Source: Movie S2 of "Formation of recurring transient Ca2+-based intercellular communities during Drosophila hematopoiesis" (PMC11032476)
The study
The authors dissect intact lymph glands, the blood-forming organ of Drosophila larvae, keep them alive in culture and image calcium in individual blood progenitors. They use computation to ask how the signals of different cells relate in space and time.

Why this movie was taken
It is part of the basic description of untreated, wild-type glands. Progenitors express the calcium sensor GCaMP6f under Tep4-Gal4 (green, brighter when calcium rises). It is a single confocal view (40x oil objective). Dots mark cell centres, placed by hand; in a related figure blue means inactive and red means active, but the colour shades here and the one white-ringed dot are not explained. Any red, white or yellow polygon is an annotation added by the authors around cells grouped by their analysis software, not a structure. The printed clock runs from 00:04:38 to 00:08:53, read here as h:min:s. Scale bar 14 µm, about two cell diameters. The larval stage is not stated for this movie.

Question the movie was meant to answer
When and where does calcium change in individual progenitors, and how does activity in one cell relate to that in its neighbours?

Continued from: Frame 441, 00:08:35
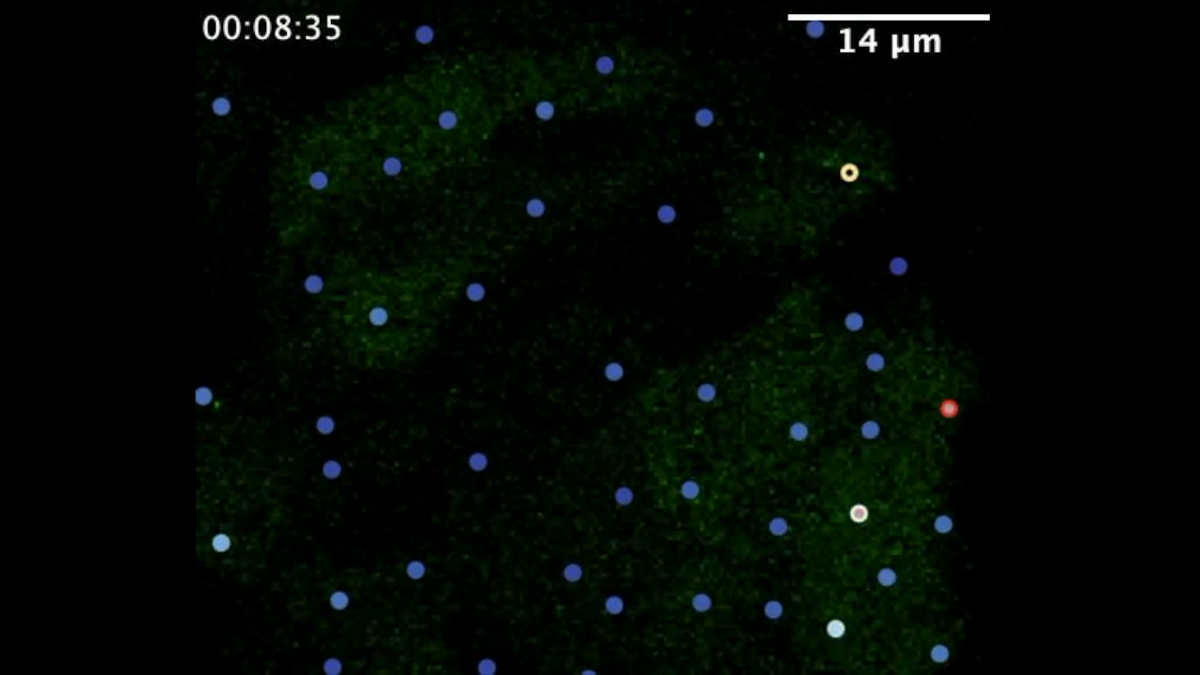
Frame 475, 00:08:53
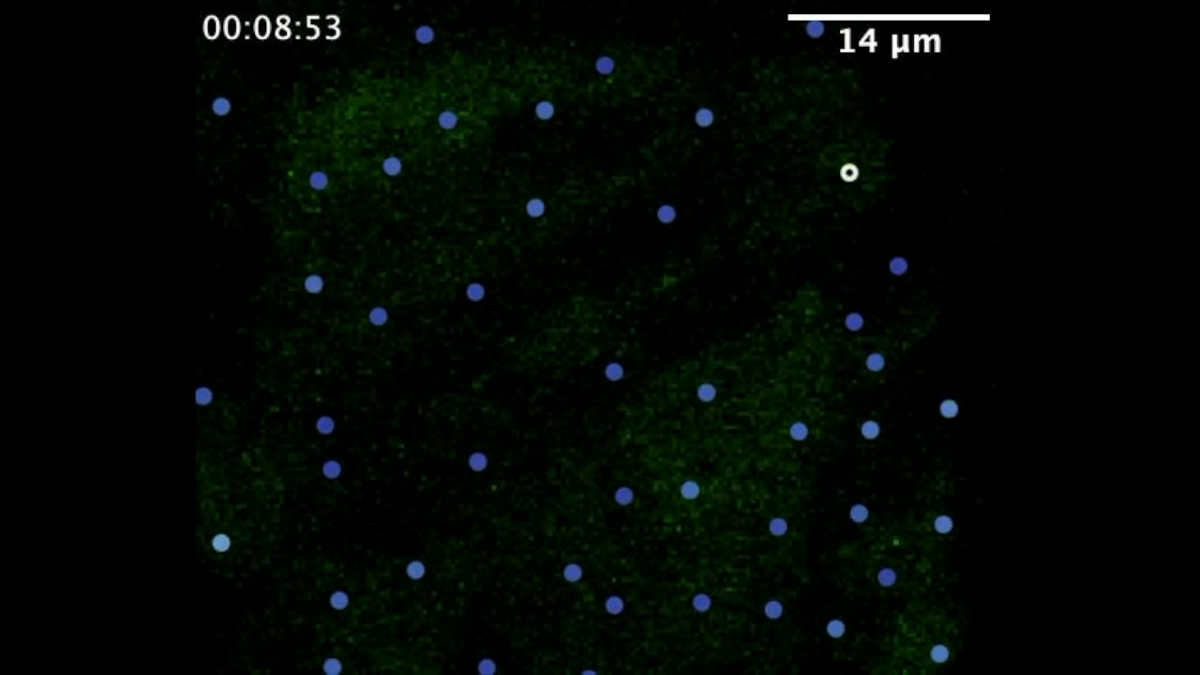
The cluster at the lower gland edge finishes clearing its calcium, and the movie ends without another full spike. The late responder falls back to its resting level by about 00:08:41. The possible next step 10 µm along the edge stayed a faint rise, strongest near 00:08:37 and gone by 00:08:46. Any trigger reaching it was probably too weak for regenerative ER release.

The candidate pair does not recover together. The unmarked cell fades to about a third of its peak, while the ringed progenitor, after peaking at 00:08:37, still keeps about half its weak rise at the last image, with its marker still ringed in an active shade. A slow, low rise of this kind suggests release or entry barely balanced by pumping. The cell inward of the marginal band is nearly quiet by 00:08:39. Between these regions, a slender unmarked cell brightens abruptly at 00:08:46, holds for about five seconds and dims by 00:08:53, with its marked neighbours silent. It lies largely where the fading strip was at the start, so it may be the same cell firing again.

The outermost edge cell, the marginal band and the deeper patch keep their steady glow, consistent with baseline calcium or sensor level. Overall, spikes are brief and selective; several follow a neighbour's within seconds, which suggests coupling but cannot prove it without blocking gap junctions.

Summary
Lymph gland progenitors rest at low cytosolic calcium and fire brief, cell-wide spikes. From other work, spikes typically arise when IP3 receptors release ER calcium, sometimes with entry from outside, and pumps end them; GCaMP6f reports the result but not its source. The gland starts nearly quiet at 00:04:38, with two weak transients peaking at 00:04:40. A lower-edge cell gives the first full spike at 00:05:23. In the deeper patch a flank cell and a larger cell rise together at 00:05:51, the next cell follows at 00:06:02–00:06:07, and a third neighbour rises weakly by 00:06:19. After scattered single rises, activity appears to travel from the outer marginal band cell (00:06:59) to the next band cell (00:07:01), then inward to two more (00:07:15 and 00:07:17), and stops; these cells also recover in roughly that order. The lower-edge cell fires again at 00:08:06 and 00:08:16, with neighbours on both sides active. By 00:08:53 most cells are near baseline, with one ringed cell still weakly raised. Several spikes show a slow foot and steep rise, which suggests regenerative release in each cell.

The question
The movie answers partly. It shows clearly when and where calcium changes: sparse spikes in single cells, each mostly confined to that cell's outline, against a mostly quiet tissue. It shows less clearly how neighbours relate. Some cells fire within seconds of an adjacent one (00:05:51–00:06:07, 00:06:56–00:07:17, 00:08:06–00:08:27), while others fire with marked neighbours silent (00:06:09, 00:07:55). Closer cells are often skipped, and the same flank cell rose with its neighbour at 00:05:51 but without it at 00:08:02. Images are about 2.3 s apart, so the shortest lags are a single interval and some orders cannot be resolved. Relay through gap junctions fits, and other work reports such a network in this gland [PMC12665145], but shared triggers or chance remain. One focal plane, few events and no blocked-junction comparison leave this open; the authors' polygons group cells without proving transfer.

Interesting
1. Touching cells recover differently. The larger deeper cell held a plateau near 40% of its peak until about 00:06:40, while its later-firing partner was near background by 00:06:33. The first lower-edge spike also paused, then dropped. Continued release or entry that stops suddenly may set spike length. I am fairly confident of the shape, less of the cause. Test: fit decays with a ratiometric sensor, then knock down SERCA or Stim/Orai in single-cell clones.

2. Lags vary along the marginal row: about 2 seconds, 14, then 2. Coupling strength or excitability may differ between contacts. Confidence is low, from one sequence and coarse timing. Test: faster volumetric imaging, IP3 uncaging in one cell, and innexin knockdown.

3. Several cells fired more than once: one lower-edge cell three times, a gland-edge cell twice within about 20 seconds, and others again minutes later, while an outermost cell only kept a steady glow. In wing discs, models with initiator cells of high PLC activity and less active standby cells reproduce such patterns [PMC8601605]; whether progenitors divide this way is a guess. I am fairly sure of the refiring, unsure of a stable role. Test: longer recordings comparing initiation rates with chance, and graded IP3 uncaging to measure each cell's threshold.

